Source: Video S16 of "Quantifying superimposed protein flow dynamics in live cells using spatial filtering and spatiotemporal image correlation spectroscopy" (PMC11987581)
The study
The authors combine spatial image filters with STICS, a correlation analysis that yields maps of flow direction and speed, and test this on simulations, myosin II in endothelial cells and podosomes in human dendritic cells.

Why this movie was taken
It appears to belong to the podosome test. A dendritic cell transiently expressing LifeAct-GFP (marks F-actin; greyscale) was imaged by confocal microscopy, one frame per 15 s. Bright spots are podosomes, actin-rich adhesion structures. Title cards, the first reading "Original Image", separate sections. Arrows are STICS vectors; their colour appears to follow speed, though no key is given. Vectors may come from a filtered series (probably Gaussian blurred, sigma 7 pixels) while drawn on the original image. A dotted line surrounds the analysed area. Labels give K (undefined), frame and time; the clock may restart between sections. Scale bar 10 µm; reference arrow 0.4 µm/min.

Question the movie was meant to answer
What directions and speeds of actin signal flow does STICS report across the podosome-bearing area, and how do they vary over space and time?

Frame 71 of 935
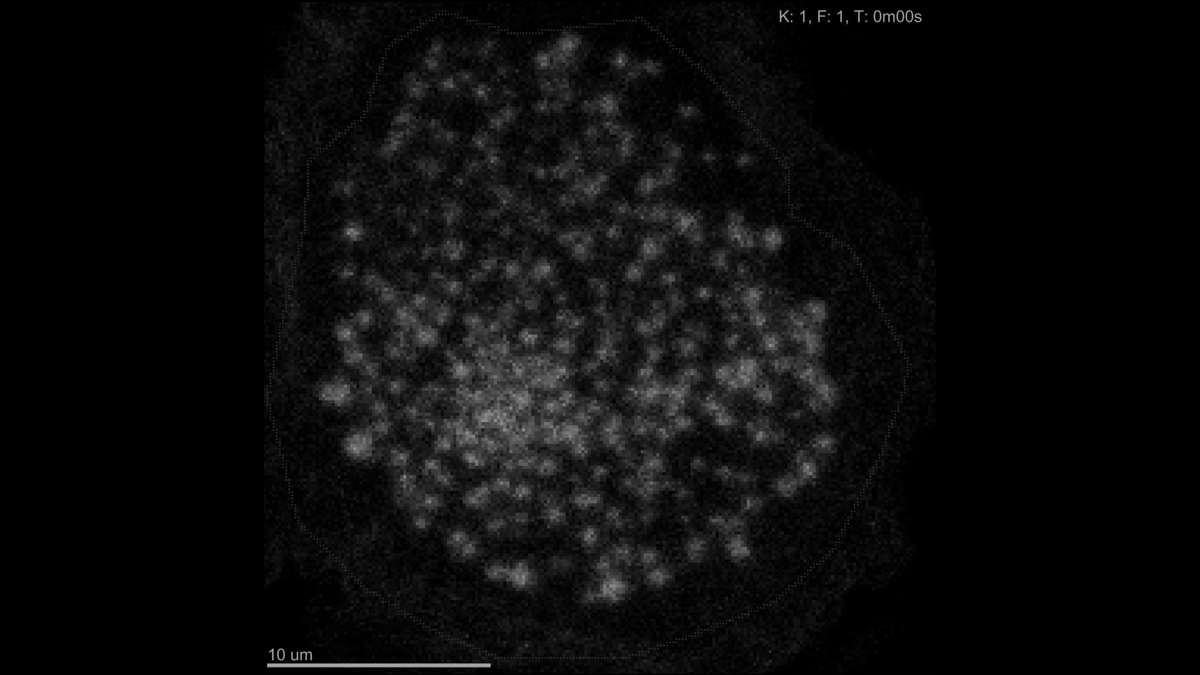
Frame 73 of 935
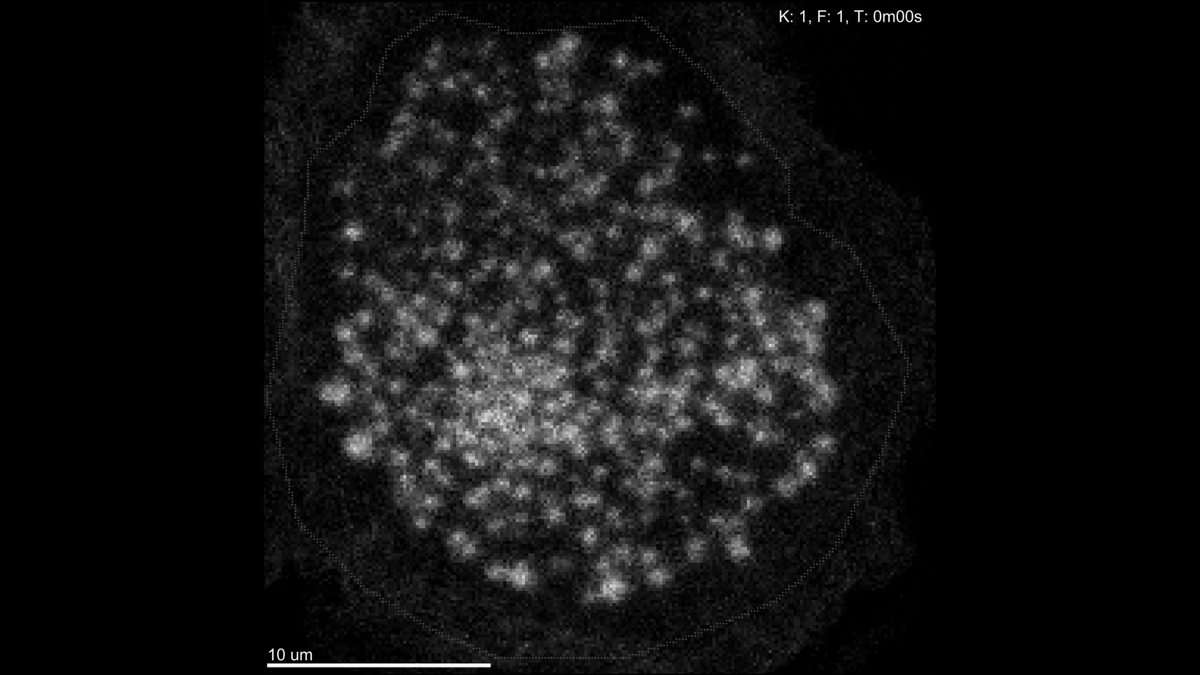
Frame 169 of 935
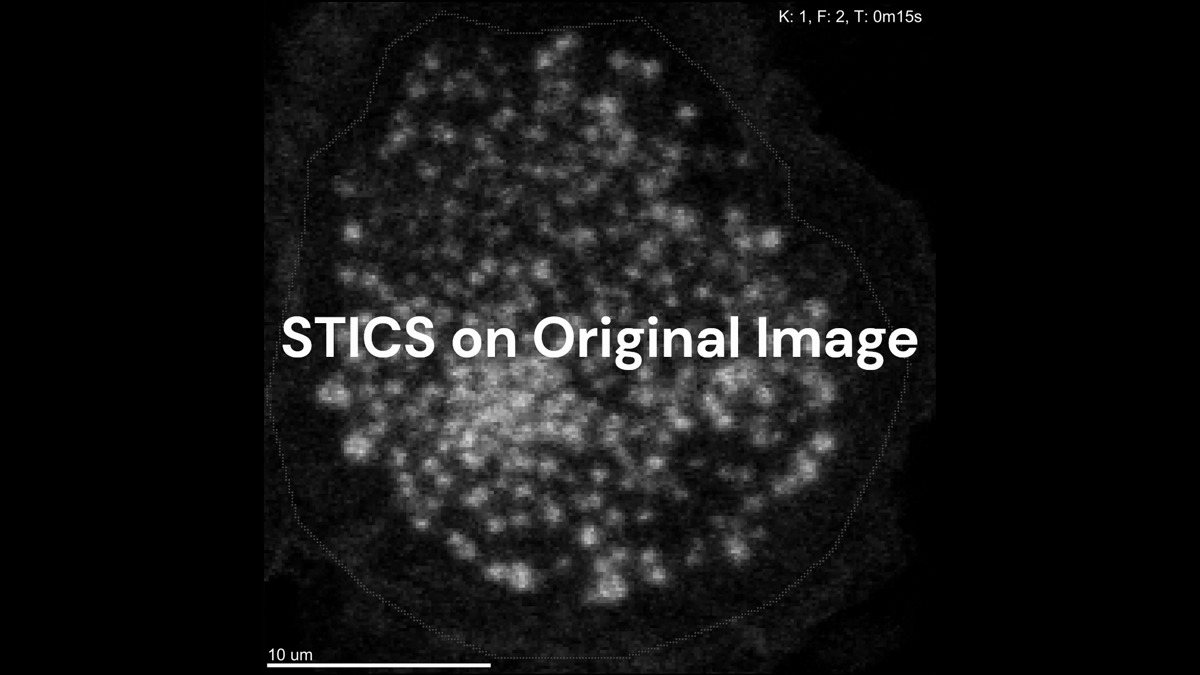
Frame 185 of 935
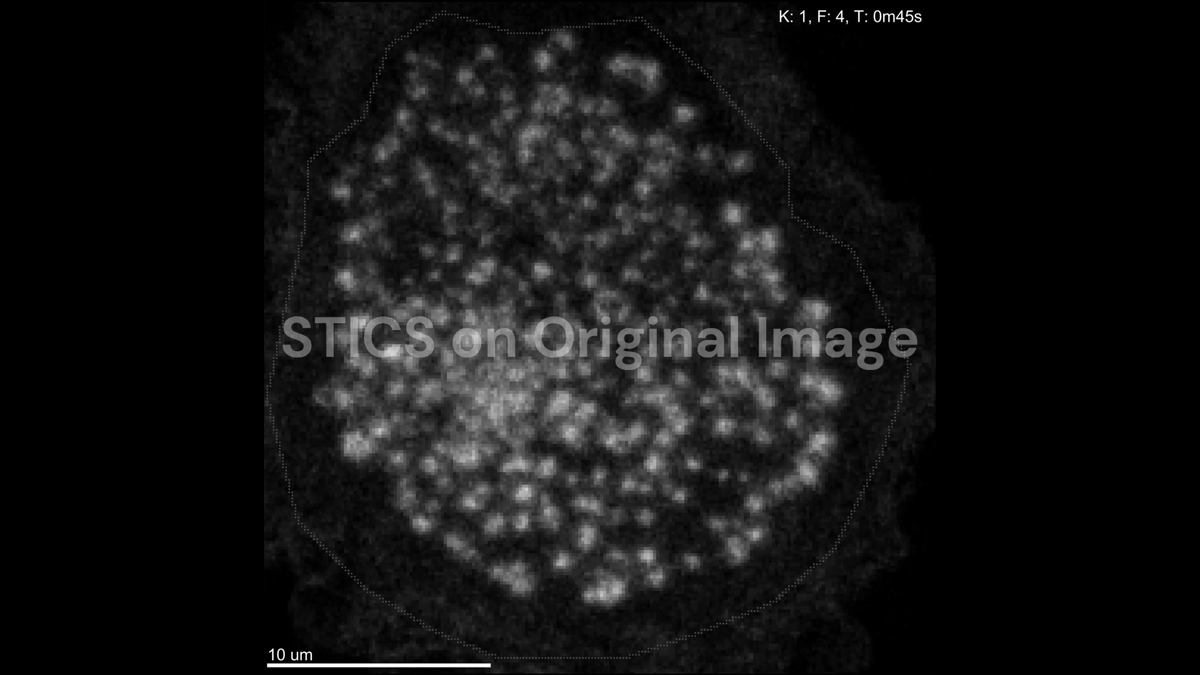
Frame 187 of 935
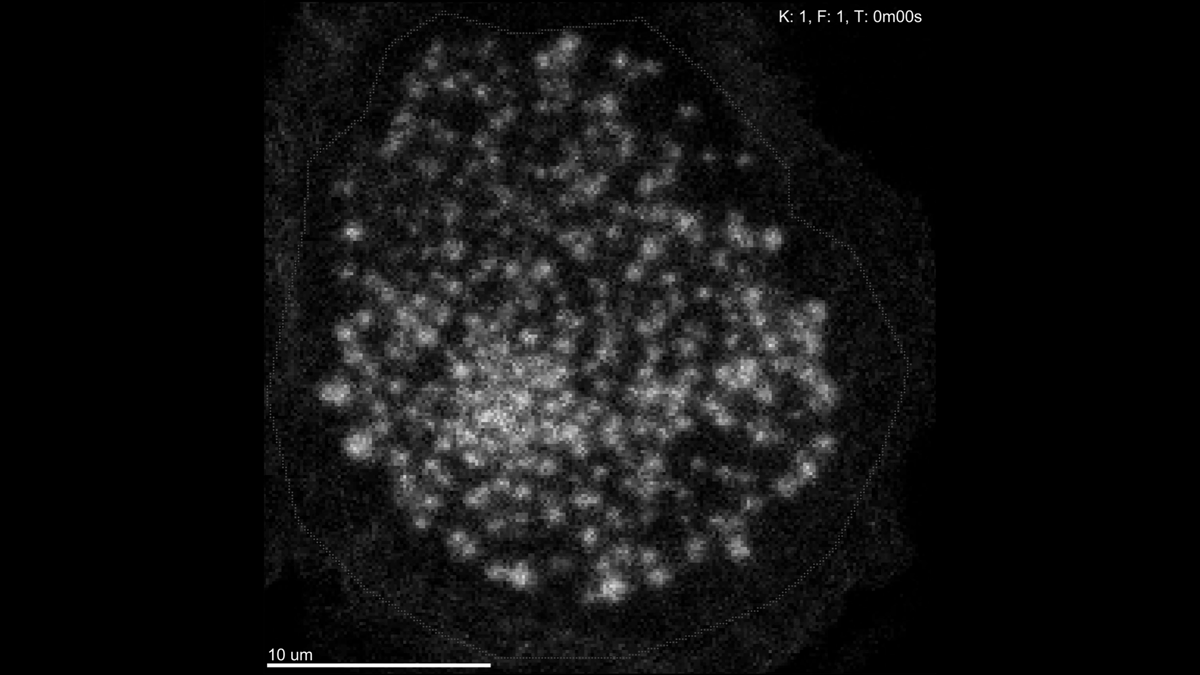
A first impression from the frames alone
Grain falls from the first time point onward, as if a recursive temporal filter had been applied before STICS. Seen: the 0 s image is the grainiest, 15 s is intermediate, and 30-45 s are clearly smoother, including in dim areas away from podosomes. Established: a recursive (Kalman-type) or running-average denoiser leaves its first image raw and smooths later ones more. Inference: later images may carry a memory of earlier ones. True core assembly and disassembly would then be faster and sharper than shown, cores could look falsely stationary, and correlation speeds could be biased low. The notes treat the grain only as a nuisance at time zero. A focus change alone would not easily explain quieter background, but changed gain, averaging or video compression could.

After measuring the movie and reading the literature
Grain is blurred in space, not remembered
The podosome images do lose grain after the first time point, but the noise is smeared between neighbouring pixels and is not carried from image to image, and much of it comes back 15 seconds after this clip ends, most likely because each image was shifted by part of a pixel for alignment.

The direct test of the cause could not be run. The alignment shifts applied to these images are not recorded, and the supplementary original-image series is already aligned. What follows rules out memory as the main cause and infers alignment.

The worry was that later images remember earlier ones, making podosome cores look falsely steady and actin flow falsely slow. The fall in grain is real: all 3 later images are quieter than 0 s in the dim sheet beyond the podosomes, with variance 0.48, 0.32 and 0.39 and almost unchanged brightness. It is not a steady fall.

Memory would make noise recur. Synthetic recursive filters with similar variance loss give 0.55-0.97 correlation between successive images; here the highest value is 0.12 at any tested displacement, or 0.165 with a coarser filter. That residue may be real structure in the sheet; weak averaging below that level is not excluded. Instead, noise is shared between neighbouring pixels: none at 0 s, mainly along x at 15 s, along both axes at 30 and 45 s. Bilinear part-pixel shifts fitted to this smearing predict variances 0.52, 0.28 and 0.32, closest at 15 and 30 s, poorer at 45 s. They fit the spectra modestly better than Gaussian blur and far better than temporal averaging in 3 of 3 images.

Movie s002 extends the same cell to 96 time points. Its first original image is the grainiest, exceeded by 0 of 95 later ones. A reference image left unshifted, or the first image of a recursive filter, would both give that. But fine grain climbs from 0.19 at 0:45 to 0.56 at 1:00, and later to 0.78. The heterogeneity maps follow the same cycle (r=0.967, shifted-series maximum 0.25), with smoothing alternating between axes. A filter with steady memory does not do this; changing shifts would. These are one cell, so no claim is made for others.

The paper says images were registered first, by a home-made Fourier-based algorithm, and mentions no temporal denoising. Linear resampling after shift estimation is my inference. The nearest opened study, PMC5062568, used registration and displayed moving averages, but the passages read do not discuss unequal grain.

Consequences look small: simulated core peaks fall 6-11%, and the blur is negligible beside the sigma-7 Gaussian filter (calculation). STICS was not rerun. This is an ordinary processing artefact, and the data give no reason to correct lifetimes or speeds for temporal memory.

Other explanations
Recursive/Kalman or running average as the main cause, <1%: synthetic controls with similar variance loss give frame-to-frame noise correlation 0.55-0.97 and lag-1 pixel correlation -0.04; observed at most 0.165 and up to 0.48. Its grain should not climb back to 0.56-0.78 of the first image. First-image-grainiest, taken alone, does fit it. A weak temporal component below about 0.1-0.15 correlation is not excluded.
Video compression, ~3%: could smooth weak texture and visibly mottles s002 originals; but grain agrees between two separately displayed sections (r=0.967), and smoothing is axis-dependent.
Deliberate spatial blur varying by image, ~4%: Gaussian fits less well and no text describes it.
Focus, gain or photon-count change, ~2%: cannot correlate photon noise between pixels (established); mean nearly stable.

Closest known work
Nearest paper opened besides the source: PMC5062568 (passages), the same group's podosome STICS study. Same: photon-counting SP8, 15 s interval, translation registration (StackReg) of drifting movies. Different: confocal series beside vector maps are shown as 10-frame moving averages, whereas no such averaging is detected here; the passages read do not discuss unequal grain.
PMC11987581 (opened): states registration, not its effect on grain.
PMC11639866 (abstract only): registration interpolation deteriorates frequency performance in X-ray detectors; same principle. PMC5589107 (abstract only): temporal interpolation reduces estimated fMRI motion; the analogue of the first reader's worry.
Linear interpolation lowering and correlating noise is established signal processing. What is left as new: only that this movie shows it; no biology.

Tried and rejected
Shift-versus-grain regression: uninformative, both sections already aligned. Border search for shifts: none visible. Recursive filter: rejected with positive controls; displaced noise memory also absent within 8 px. Cubic interpolation: predicts 0.66, 0.57, 0.57, too weak. Gaussian blur: less good, not strongly different. s002 native grid in the original section not recoverable by comb; scale 3.63 found by matching to the maps. Successive noise correlation in the s002 ring: median 0.13, only 108 pixels, weakly against zero memory and not relied on. s005 and s016 show no abrupt loss after the first image, which does not help the registration account, but upscaling and display limit them. s010 varies 2.3-fold; fibres and upscaling confound its x/y ratio.

